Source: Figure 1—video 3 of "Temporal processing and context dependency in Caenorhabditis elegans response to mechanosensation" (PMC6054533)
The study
The authors film many young adult C. elegans crawling on unseeded agar plates, stimulate them with plate taps or with red light that activates the six soft-touch neurons, and classify behaviour automatically from posture.

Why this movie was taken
It illustrates the behaviour classification on one example animal. The paper's table lists it under the random-noise light series: strain AML67 (Pmec-4::Chrimson, a light-gated channel in touch neurons), grown with all-trans-retinal. No stimulus display is visible in the supplied frames. Right: the worm under infrared light, kept centred although it moves; green line, detected centreline; green dot, head. Left: a two-dimensional map (t-SNE) of posture dynamics divided into nine named regions; yellow ring, the animal's instantaneous position. Higher Forward numbers mean faster forward states; map axes are arbitrary. Recording was at 14 frames per second, about 20 µm per original camera pixel; playback speed is not stated, and there is no clock or scale bar. Classification timing can be uncertain by up to a few seconds.

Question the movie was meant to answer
How does one worm's position on the behaviour map relate to its posture and movement over time?

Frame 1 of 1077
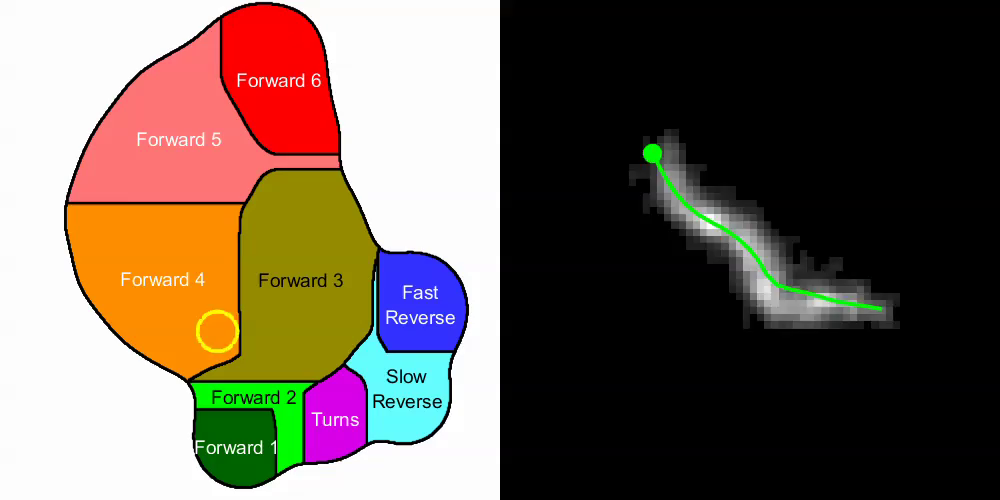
A young adult *C. elegans* crawls by passing waves of bending along its body. Excitatory cholinergic motor neurons contract body-wall muscle on one side while GABAergic neurons relax the opposite side. From other work, the premotor interneurons AVB and PVC promote forward waves that run from head to tail, whereas AVA, AVD and AVE promote reversal. The six soft-touch neurons feed this circuit: anterior touch usually triggers backing, posterior touch acceleration. In this strain all six should carry Chrimson, so red light can depolarise them together, without mechanical force. No stimulus display is shown, so I cannot tell whether these neurons are being driven now. The movie probes how changing posture corresponds to behavioural state, with the map summarising posture dynamics rather than the animal's location on the plate.

The worm is currently classified in Forward 4, a moderately fast forward state, near its border with Forward 3. Its body fits that reading: it is extended in a shallow S, with gentle alternating curves in the front half and a sharper bend toward the tail, as expected of a travelling wave, and no deep turn-like coil. One posture cannot reveal wave direction or speed, so forward movement rests on the classifier until later frames show the bends moving.

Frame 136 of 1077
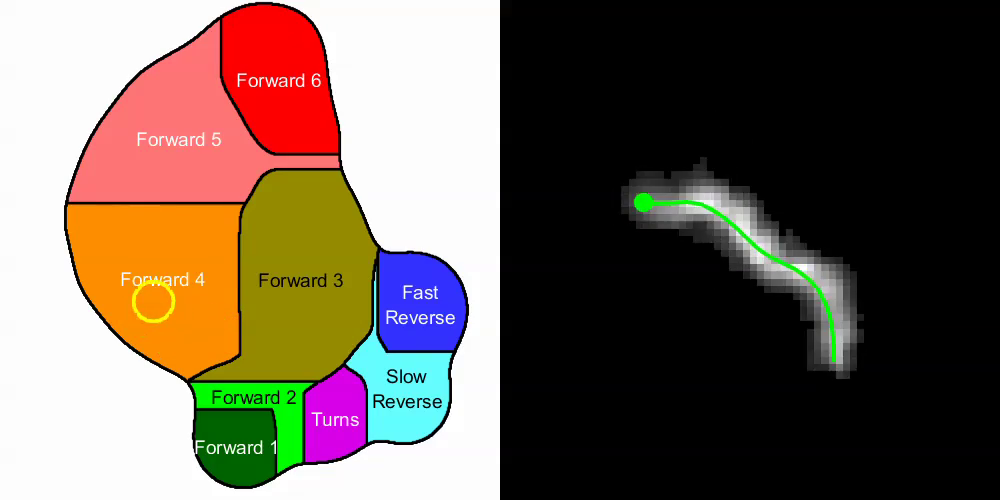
The worm is now demonstrably crawling forward, because its bends travel from head to tail, supplying the direction that a single posture could not. A bend just behind the head at frame 46 passes through midbody by about frame 91 and reaches the posterior quarter by frame 136, while bends of alternating sign form behind the head to replace it. On agar, such backward-moving waves push against the surface and drive the animal headfirst; its displacement is hidden here because it is kept centred.

In other work, AVB is coupled electrically to B-type motor neurons, which sense bending of the segment ahead and contract the next muscles in turn. That is probably what sustains this steady wave. No reversal or deep turn interrupts it, and the worm stays in Forward 4, moving away from the Forward 3 border. This fits one persistent forward state with modest variation; it need not mean acceleration or a touch-neuron response.

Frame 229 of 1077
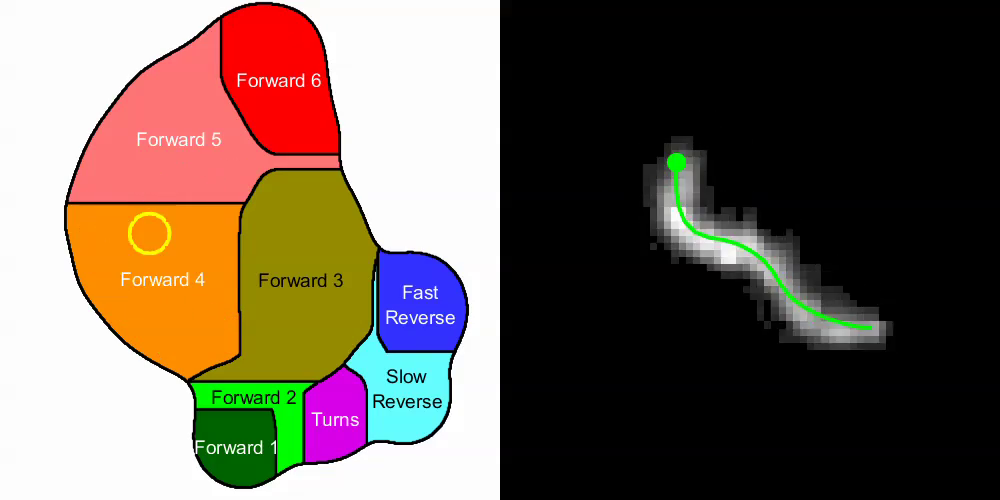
The worm keeps crawling forward, renewing its wave at the head. One bend forms behind the head by frame 151, passes midbody around frame 198 and lies near 78% of body length by frame 229. Behind it come an opposite bend (frame 183) and then another of the original sign (frame 213), so a full cycle takes about 60–70 movie frames. In other work, head motor neurons such as SMD and RMD help drive these alternating head swings, and B-type motor neurons pass each bend tailward through stretch feedback.

The animal drifts toward the Forward 5 border and crosses it only for moments, around frames 199, 217 and 225–227, each time returning to Forward 4. Bends now travel slightly faster than before, about 25% of body length per 30 frames against about 21%, so a slight quickening is real but small, perhaps from stronger forward drive. The head bend at frame 229 is deeper but may only be steering: the trunk wave continues, with no reversal or coil, and nothing here ties the drift to touch-neuron activation.

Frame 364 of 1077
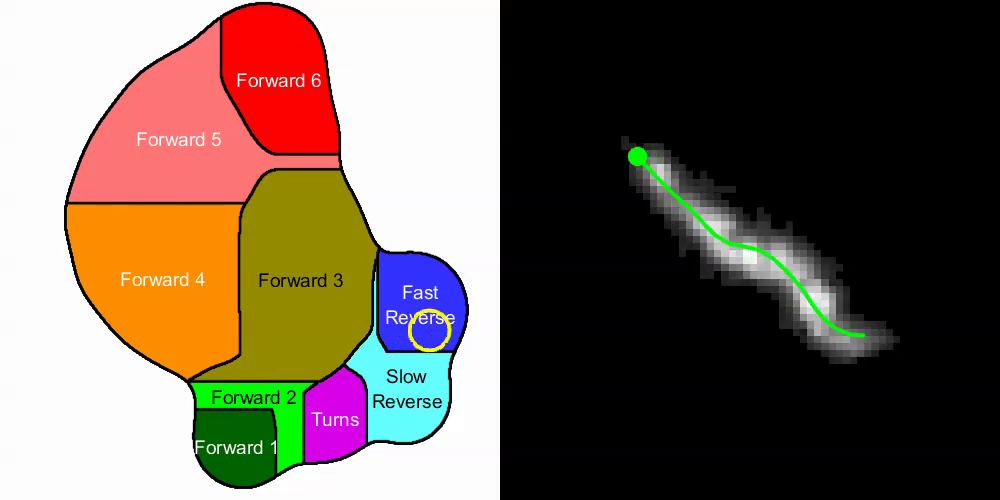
The worm abandons steady forward crawling for one brief, quick reversal and then hesitates, and a second reversal label arrives before any second backing. The deep head bend still travels tailward to about 40% of body length by frame 251, as the animal leaves Forward 4 through Forward 3 and Forward 2, so it was part of the forward wave. Between about frames 259 and 269 the same bend shifts headward to near 20%, and a new bend curves the tail, so the wave now runs tail to head. The animal is in Slow Reverse from about frame 253 to 283, although the bends themselves move quickly for that short time.

Bends then creep tailward, from about 24% to 40% of body length between frames 273 and 341, roughly a third of the early speed, while the animal shifts among Forward 2, 3 and 4 near their shared corner. From about frame 353 it is in Fast Reverse, yet by frame 364 the trunk bends have not moved along the body; only the front has straightened.

From other work, AVA, with AVD and AVE, probably drives A-type motor neurons for backing while AVB drive falls, and incomplete switching could explain the hesitation. Touch-neuron light could trigger this, but so could spontaneous reversal; no stimulus timing is available.

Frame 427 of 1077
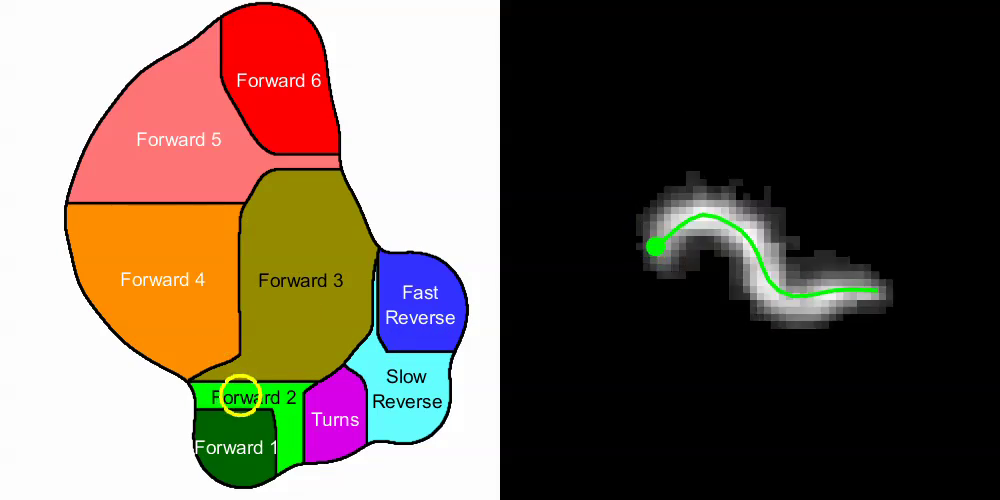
The worm makes its short second reversal, then begins slow forward movement again. Backing now becomes visible: the tail bend barely shifts from frame 364 to about 375, moves headward faster from frame 385, and lies near 60% of body length by frame 406, when an opposite bend has formed at the tail. From other work, A-type motor neurons can generate rhythm themselves, and AVA drives or gates them (PMC5780044), which probably explains why these waves start at the tail.

Between frames 406 and 417 backing stops. The worm bends its head deeply to the other side from about frame 411, the posterior bend slips slightly tailward, and the tail-tip bend fades by frame 427. Its classification jumps from Fast Reverse, at about frame 413, through the Forward 3/4 border to Forward 2, fitting a restart at low speed, probably as AVB drive replaces AVA drive. The head bend may reorient the worm, but it never coils or enters Turns in these frames.

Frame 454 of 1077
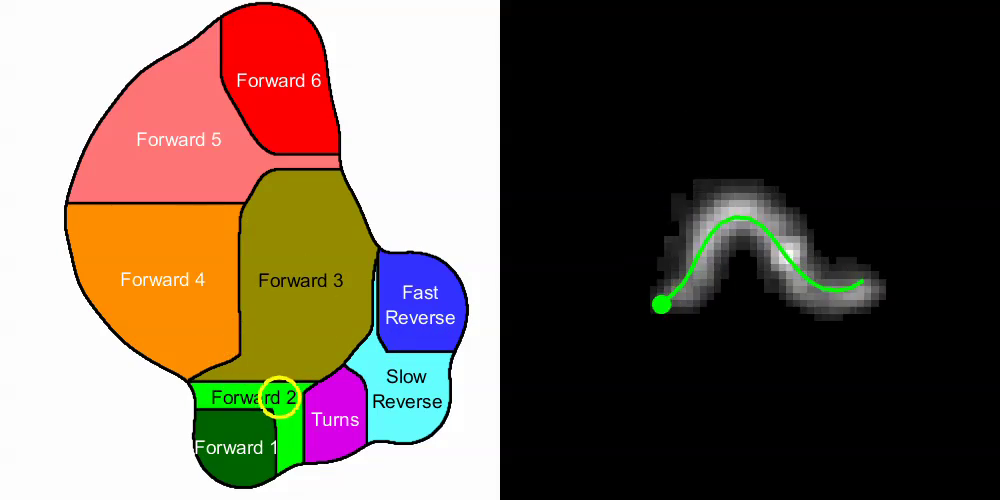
The worm has restarted forward crawling. It first bends its head more deeply until about frame 431, then straightens it, and the bend passes tailward, from roughly the front fifth at frame 427 to about 40% of body length by frame 454. The posterior bend also slips toward the tail tip, and the head starts to curve slightly the opposite way, the probable start of the next half-cycle. This first bend travels about as fast as bends did in the earlier steady run, so the restart is not yet sluggish in its wave: AVB and B-type motor neurons are probably re-engaging after AVA activity falls.

The deep head swing fits steering after reversal, perhaps through SMD and RIV, but the body never coils and the animal never enters Turns. It is mostly in Forward 3 from about frame 429 to 447, then returns to Forward 2 by frame 449, while posture changes smoothly. These slow-forward labels do not match the bend's speed over this short stretch, so the switches probably reflect the low overall rhythm, or classifier uncertainty, within one restart.

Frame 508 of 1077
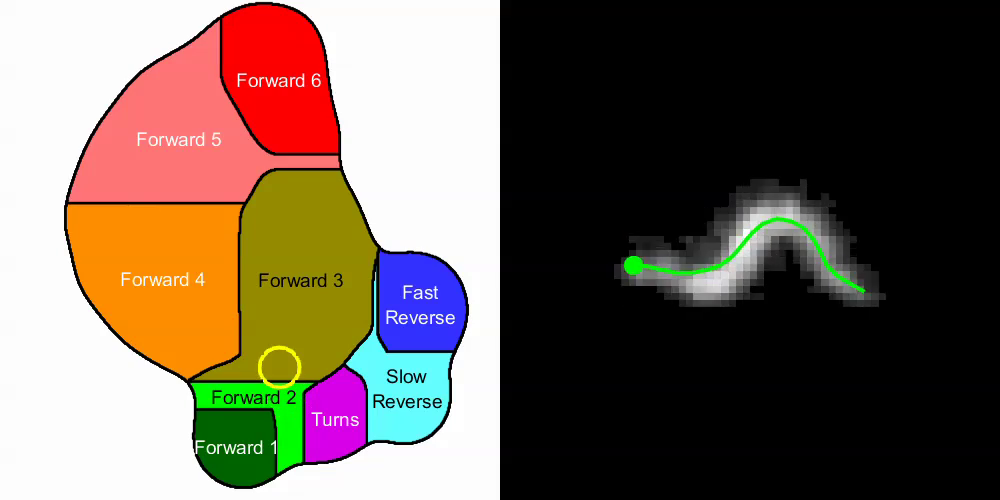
The worm's forward crawl turns slow and hesitant, then begins to push its wave along faster. The main bend slips from about 40% of body length to 45% by frame 472, hardly moves around frames 481–490, then reaches about 60% by frame 508. The old posterior bend flattens near the tail from about frame 472. An opposite bend behind the head deepens up to frame 499, then shifts back toward the front quarter as the head straightens. The bends still move head to tail, with no clear reversal or coil.

This wave covers about half as much of the body per movie frame as in the earlier steady run. The head rhythm and AVB drive are probably both weak, and because B-type motor neurons follow bending ahead of them, a slow head swing would hold back the trunk. The worm is mostly in Forward 3 until about frame 470, settles in Forward 2 from frame 473 to 505, then edges back into Forward 3. The Forward 2 spell covers the slowest stretch, and the exit is consistent with the late quickening, though so small a crossing could be classifier uncertainty.

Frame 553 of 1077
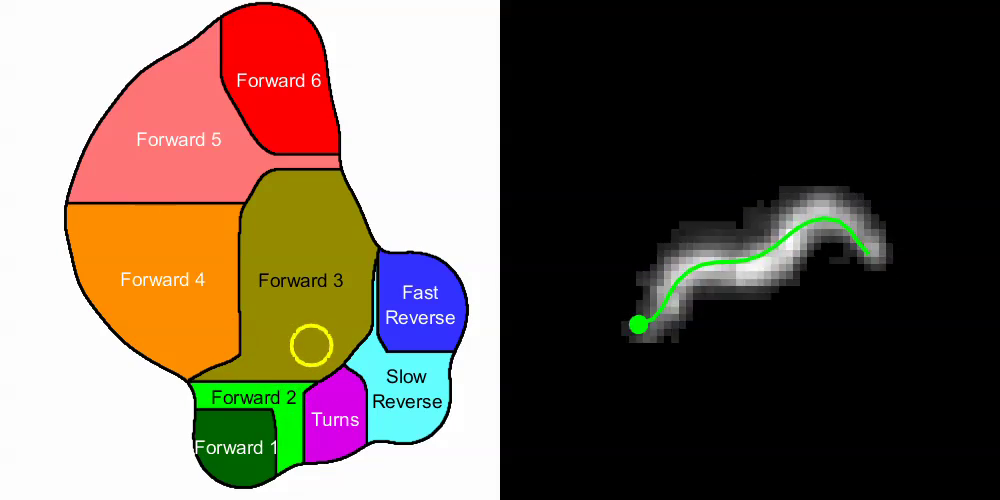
The worm keeps crawling forward and its wave gradually regains rhythm. The main bend moves from about 60% of body length to only about 65% by frame 531, then reaches about 80% by frame 553, while the opposite bend behind it follows to about midbody. A new head bend starts by frame 523, deepens through frame 545 and then begins passing tailward as the head tip straightens. Successive head bends peak roughly 45 frames apart, against about 35 in the earlier steady run, so this crawl is still slow.

The quicker trunk wave follows the renewed head swing, which fits recovering AVB drive and B-type motor neurons passing each bend backward, though neither is visible. The animal stays mostly in Forward 3, dipping into Forward 2 near frame 525, nearing the Forward 4 border soon after and touching the edge of Turns for one moment near frame 551. Its wave continues without reversal or coil, so these excursions probably reflect classifier uncertainty more than separate behaviours.

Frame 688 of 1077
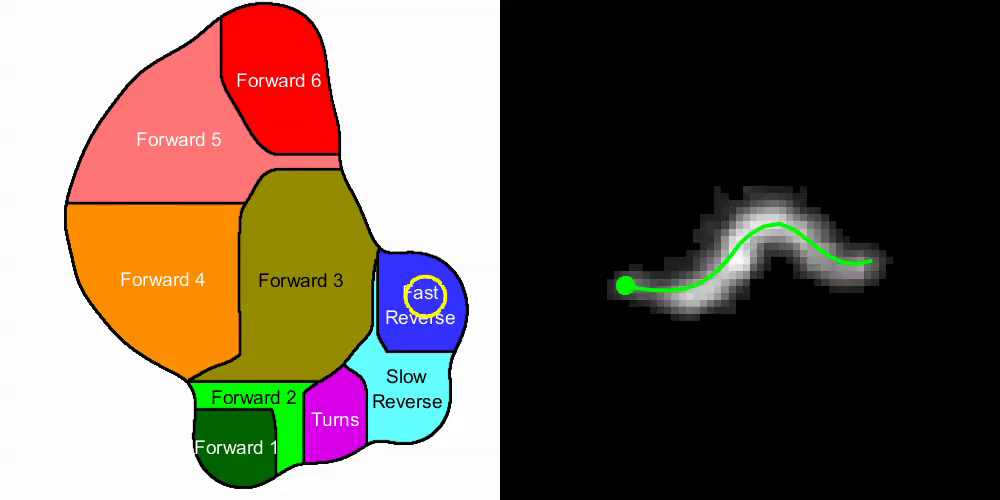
The worm gives up its slow forward crawl, nearly stops, advances once more, and then launches a stronger reversal. Its bends still creep tailward through frame 598, as a new head bend forms in Forward 3. By frame 621 it has flattened the front half and the trunk wave has almost stopped, in Forward 3 and 4. Between about frames 625 and 640 the wave moves again: a midbody bend slips from 60% to nearly 70% of body length, and the old tail bend runs out. The animal flickers through Forward 5, with one moment in Forward 6, between frames 623 and 651, yet this advance is no faster than the early run, so those labels probably mark a transition more than a sprint.

The head bends deeply by frame 643 and stays bent while the trunk bends start edging headward from about frame 655. By frame 688 one bend has moved from about 70% to 30% of body length, the next follows to about 65%, and an opposite bend has formed at the tail. This backing is longer and deeper than before, matching Fast Reverse from frame 653.

AVA drive onto A-type motor neurons probably rose abruptly this time, with less competition from AVB. Light-activated touch neurons are a plausible trigger, but a spontaneous reversal remains possible without stimulus timing.

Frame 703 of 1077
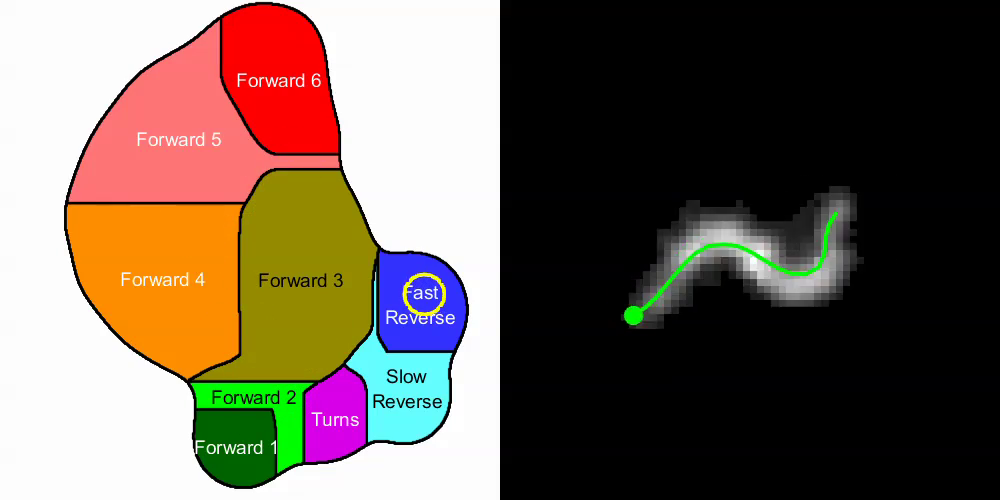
The worm sustains its reversal, running a vigorous wave from tail to head. The midbody bend moves from about 65% to just under 40% of body length in 15 frames, nearly twice as fast per frame as bends travelled in the early forward run. Ahead of it, the anterior bend slides off the head by about frame 703, leaving the front nearly straight. Behind it, the tail bend deepens and advances to about 75%, lifting the tail tip sharply by frame 703.

Because curvature is strongest at the rear and fades at the head, the rear is probably leading: in other work, A-type motor neurons act as a chain of local oscillators, with AVA setting their output and the most posterior unit a candidate leader (PMC5780044). The straightened front shows no fresh head swing; in touch-evoked reversals, tyramine from RIM suppresses head movements (PMC3614513), though the outgoing wave alone could explain this. The animal stays in Fast Reverse, suggesting sustained AVA drive rather than another faltering switch, with no coil yet.

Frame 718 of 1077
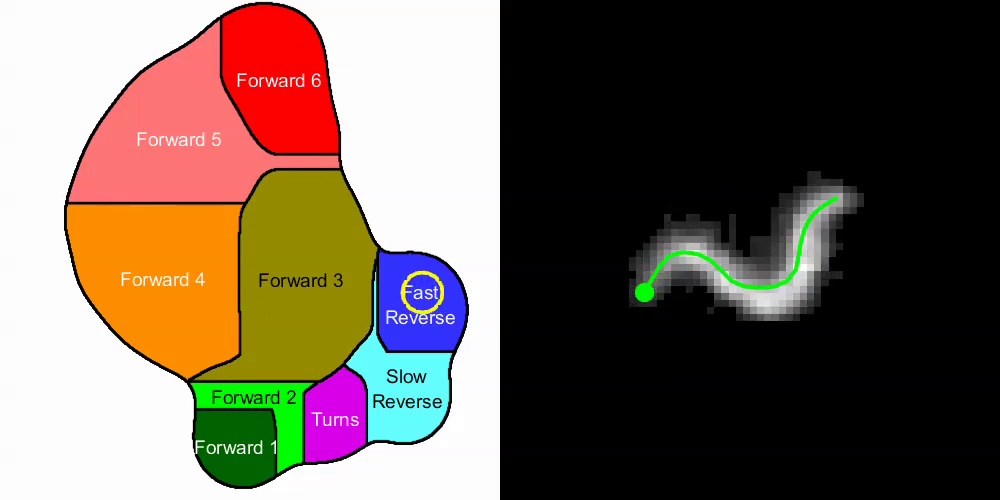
The worm keeps backing at full rhythm, starting the next half-cycle at its tail. The main bend moves from just under 40% to about 22% of body length, and the opposite bend behind it from about 75% to 60%. As these move headward, the tail curls the other way from about frame 711, and by frame 718 forms a clear new bend near 85–90%. This follows the previous tail bend by roughly 25–30 frames, somewhat quicker than the head rhythm of the early forward run, which took about 35 frames per half-cycle, so sustained AVA drive is probably keeping posterior A-type motor neurons cycling. In other work, forward and backward rhythms come from different oscillators (PMC5780044), so they need not share a pace.

The front half curves again as the wave reaches it. Its earlier straightness was therefore probably mostly the gap between bends, although the head tip still shows no independent swing and tyramine could still be suppressing it. The animal barely moves within Fast Reverse, so one map position can represent an ongoing rhythm while posture changes continuously. It shows no sign of stopping or coiling.

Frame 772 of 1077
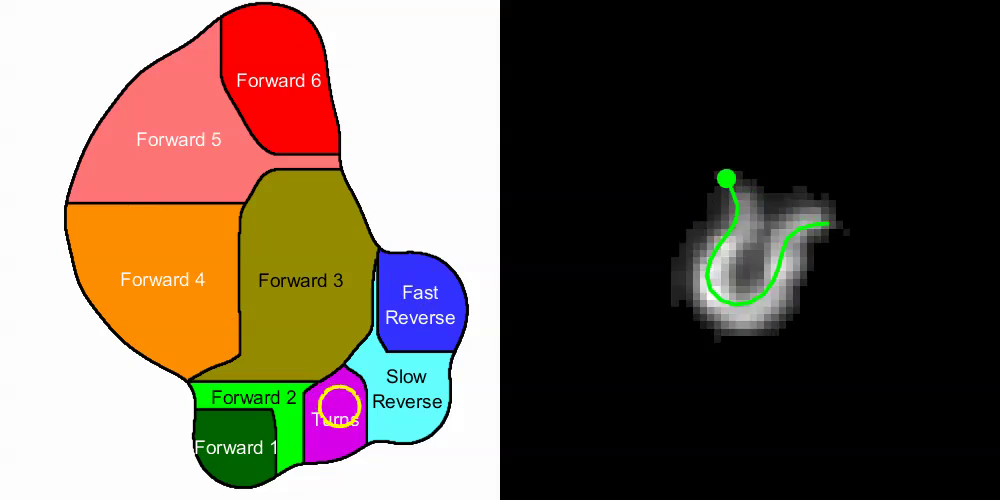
The worm ends its reversal with a deep, omega-like turn and begins to crawl out of it on a new heading. Backing continues to about frame 737, as the trunk bend moves from about 60% to 35% of body length. The bend then stops instead of running off the head. From about frame 741 the head curves sharply to the same side, adding a second, deeper bend in front of the first, and the tail bend slips tailward, so the wave is already reversing. By frames 755–759 the head nearly meets the trunk and the two bends have merged; by frame 772 the head extends outward with a slight opposite neck bend, while the deep bend lies near 45% of body length.

AVA drive is probably giving way to AVB while SMD and RIV sharpen the bend. In touch escape, an omega turn starts with a steep ventral head bend as forward movement resumes, and tyramine from RIM inhibits ventral GABA neurons through SER-2, helping ventral muscle contract strongly (PMC3614513); the bend's side is unresolved here. The animal crosses Forward 3 at frames 739–745, probably a transition rather than a run, and is in Turns from frame 747. This sequence fits escape, but spontaneous reversals can end this way too.

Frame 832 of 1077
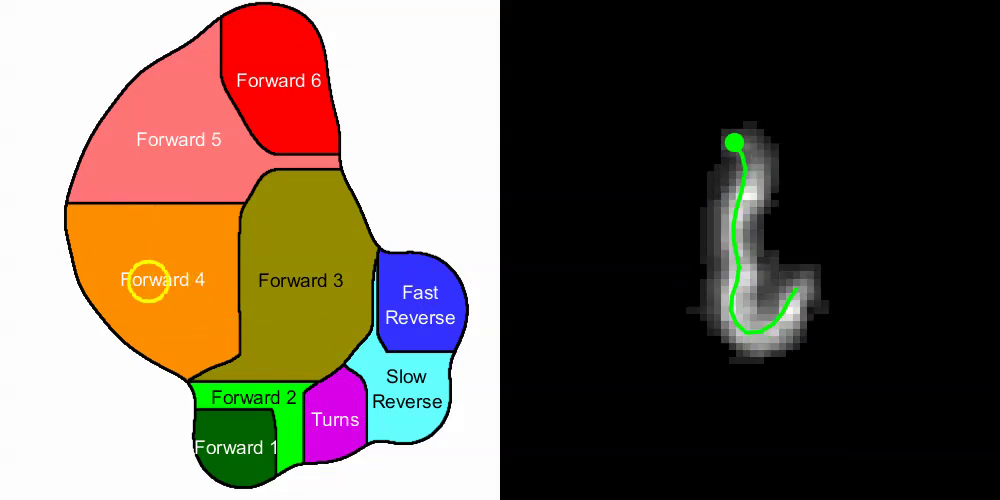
The worm uncoils from its turn and resumes forward crawling on a strongly changed heading. It changes little through frame 782, then extends its head and front half by frame 792. The deep bend moves tailward from about midbody to three-quarters of body length by frame 832, and the old opposite tail bend runs out. The rear still folds back toward the front, so the new heading departs steeply from the path the tail is following.

AVB drive probably dominates again, as the head regains rhythm: it swings toward the deep bend's side at frame 812 and the other way by frame 832, while the frame-812 bend spreads tailward. Roughly 25–30 frames per half-cycle is slightly quicker than the early run's 35 or so, although the deep bend travels more slowly, probably because the exaggerated turn is still clearing.

The animal is in Forward 3 from frame 775 to 781 while still deeply bent, then in Forward 4 from frame 783, apart from one brief return. Classifier timing may explain that early label; the later forward state agrees with the wave.

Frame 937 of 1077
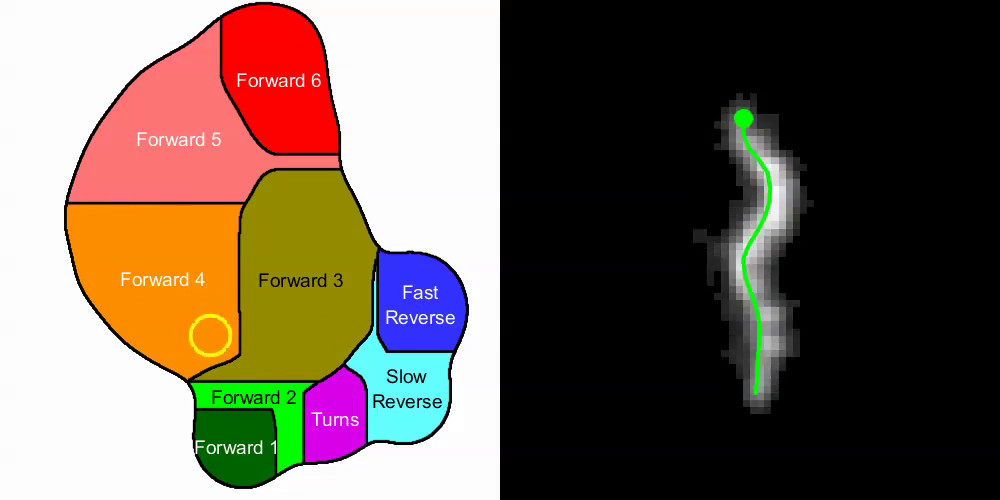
The worm finishes clearing its turn and settles into forward crawling on the new heading, though the rhythm gradually slows. The deep turn bend opens from a hook at frame 832 to nearly a right angle by frame 867 and has almost run off the tail by frame 902, so the rear has followed the head round onto the new path.

Behind the head, ordinary alternating bends replace it. One moves from about 15% of body length at frame 867 to just past midbody by frame 937, with an opposite bend following. This is slightly slower per frame than in the first run, and head swings now alternate about every 40 frames. AVB drive and the head rhythm are probably easing while B-type motor neurons still pass each bend tailward.

The animal stays in Forward 4, apart from a brief touch of Forward 3 near frame 878, and drifts toward Forward 3, then toward the Forward 2 corner, matching the slower wave. Fading post-reversal arousal could explain this, as could spontaneous variation.

